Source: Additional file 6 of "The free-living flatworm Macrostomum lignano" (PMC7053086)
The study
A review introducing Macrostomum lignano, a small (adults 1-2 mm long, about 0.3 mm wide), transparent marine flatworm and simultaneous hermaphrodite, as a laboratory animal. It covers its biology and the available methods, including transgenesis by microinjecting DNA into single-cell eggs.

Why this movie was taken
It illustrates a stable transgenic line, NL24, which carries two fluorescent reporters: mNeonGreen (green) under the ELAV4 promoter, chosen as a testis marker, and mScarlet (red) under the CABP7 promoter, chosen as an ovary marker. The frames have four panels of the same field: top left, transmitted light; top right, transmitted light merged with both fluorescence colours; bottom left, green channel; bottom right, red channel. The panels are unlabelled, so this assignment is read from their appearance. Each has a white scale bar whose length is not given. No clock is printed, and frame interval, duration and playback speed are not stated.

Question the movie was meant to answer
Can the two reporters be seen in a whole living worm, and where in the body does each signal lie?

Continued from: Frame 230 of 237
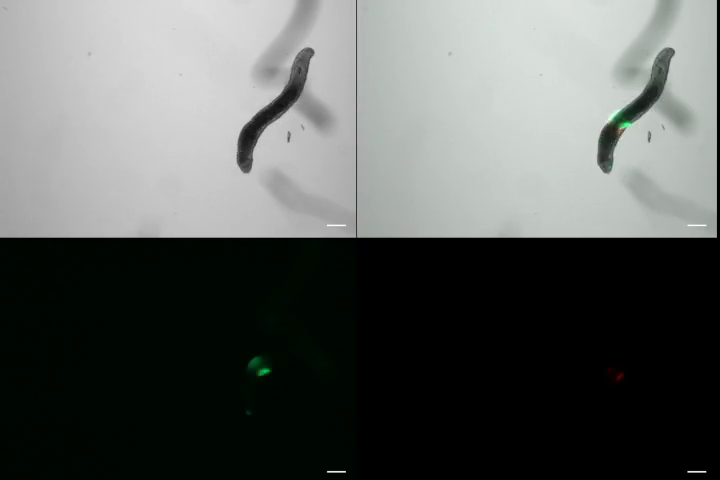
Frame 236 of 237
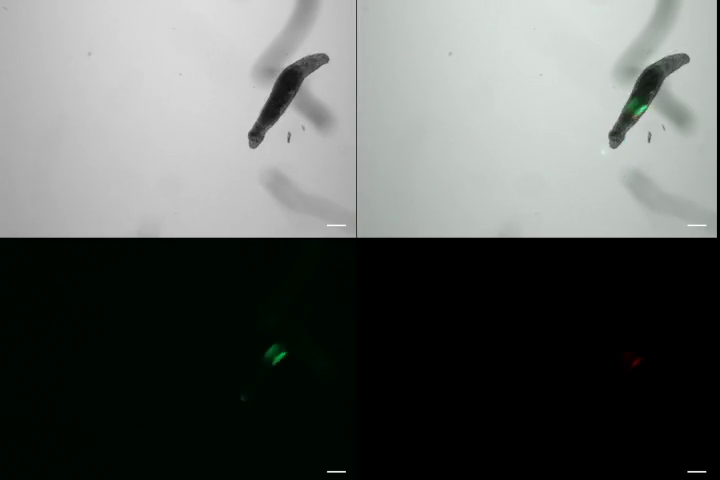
The worm shortens, pulls its rear headward and turns its head back toward the flank that was concave in the earlier C. Longitudinal muscles probably shorten the trunk and contract more strongly on that flank behind the head, while the opposite rear curve relaxes. The tail advances, so any adhesive hold had been released. Circular muscles probably squeeze the narrowed rear, setting off the tail plate as a knob and packing dark gut contents into a swollen front trunk. This reverses the latest course correction, though the single-step change cannot be timed.

As the trunk straightens, the mNeonGreen testes become parallel to it and return inside its outline. Just tailward, one mScarlet ovary spot is bright and its partner faint, the same imbalance as in the previous posture. The faint spot trails outside the advanced tail, again fitting channel delay. Across these postures, both reporters keep their anatomical order, supporting testis and ovary expression in the intact worm; the tail signal's source remains unresolved.

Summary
The worm moves by combining two systems. Ventral cilia probably supply gliding, while longitudinal muscles shorten or bend the body and circular muscles narrow and lengthen it. No clock is shown. The movie holds about 40 separate camera images, each repeated for about six frames, so only frame numbers are given, and speeds and pauses cannot be read.

By frame 20 the worm uncoiled and moved head first. Between about frames 37 and 127 it contracted strongly several times (frames 37, 67, 104), re-extended and swept its head; its gonads moved only about a sixth of an extended body length overall. From about frame 134 it bent, reached and advanced along a changing course, forming a J by frame 157 and a hook by frame 200, and its gonads moved about two-thirds of a body length from frame 127. It ended at frame 236 with its rear drawn in.

Dark gut contents packed and spread with these shape changes. The mNeonGreen-labelled testes and mScarlet-labelled ovaries shifted and deformed, but their head-to-tail order stayed the same. Total signal of each reporter fluctuated without a lasting trend, and the brighter flank swapped between postures, so no change in expression was evident.

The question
The movie answers the question largely, but not at cellular resolution. Both reporters can be seen in a whole, freely moving worm. ELAV4-driven mNeonGreen lies in two trunk organs, positioned as testes, and CABP7-driven mScarlet lies immediately tailward, positioned as ovaries. Frames 67 and 104 show both pairs most clearly, spread apart by contraction. In frames 1 and 200 the two mScarlet organs are hard to separate; in frame 236 one is bright and its partner faint.

Organ identity is inferred from known anatomy and agrees with published ELAV4 and CABP7 reporter lines (PMC5730564), because no cells are resolved here. Apparent signal outside the body is explained by channel delay: it falls where that part of the body had just been. One focused worm, without a nontransgenic control, cannot establish complete specificity or heritability.

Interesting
First, a faint mNeonGreen-channel spot follows the tail (frames 1, 157, 236). Sperm in the seminal vesicle is plausible, since an ELAV4 reporter line labels it (PMC5730564). Yet the spot's colour is clearly less pure than equally bright testis signal, which points to autofluorescence or scattered light in part, although video compression limits this test. I am fairly sure it originates in the tail and unsure of its identity. Confocal and spectral imaging of immobilised transgenic and wild-type worms would test this; mating to wild-type partners could show whether labelled sperm are transferred.

Second, head and trunk often bend or shorten differently (frames 104, 134, 187), suggesting regionally separate motor control. I am confident of the movement but only moderately of the neural interpretation, as body mechanics could contribute. Calcium imaging of muscle and neurons, or local nerve lesions, could separate these.

Third, strong contractions and little travel dominate early, with more travel later: after frame 127 the gonads move roughly three times as far per camera image as before. This could mean adaptation to illumination or handling, or ordinary variation; confidence is low with one worm. Original timestamps and repeated trials with varied excitation wavelength and intensity would test it.

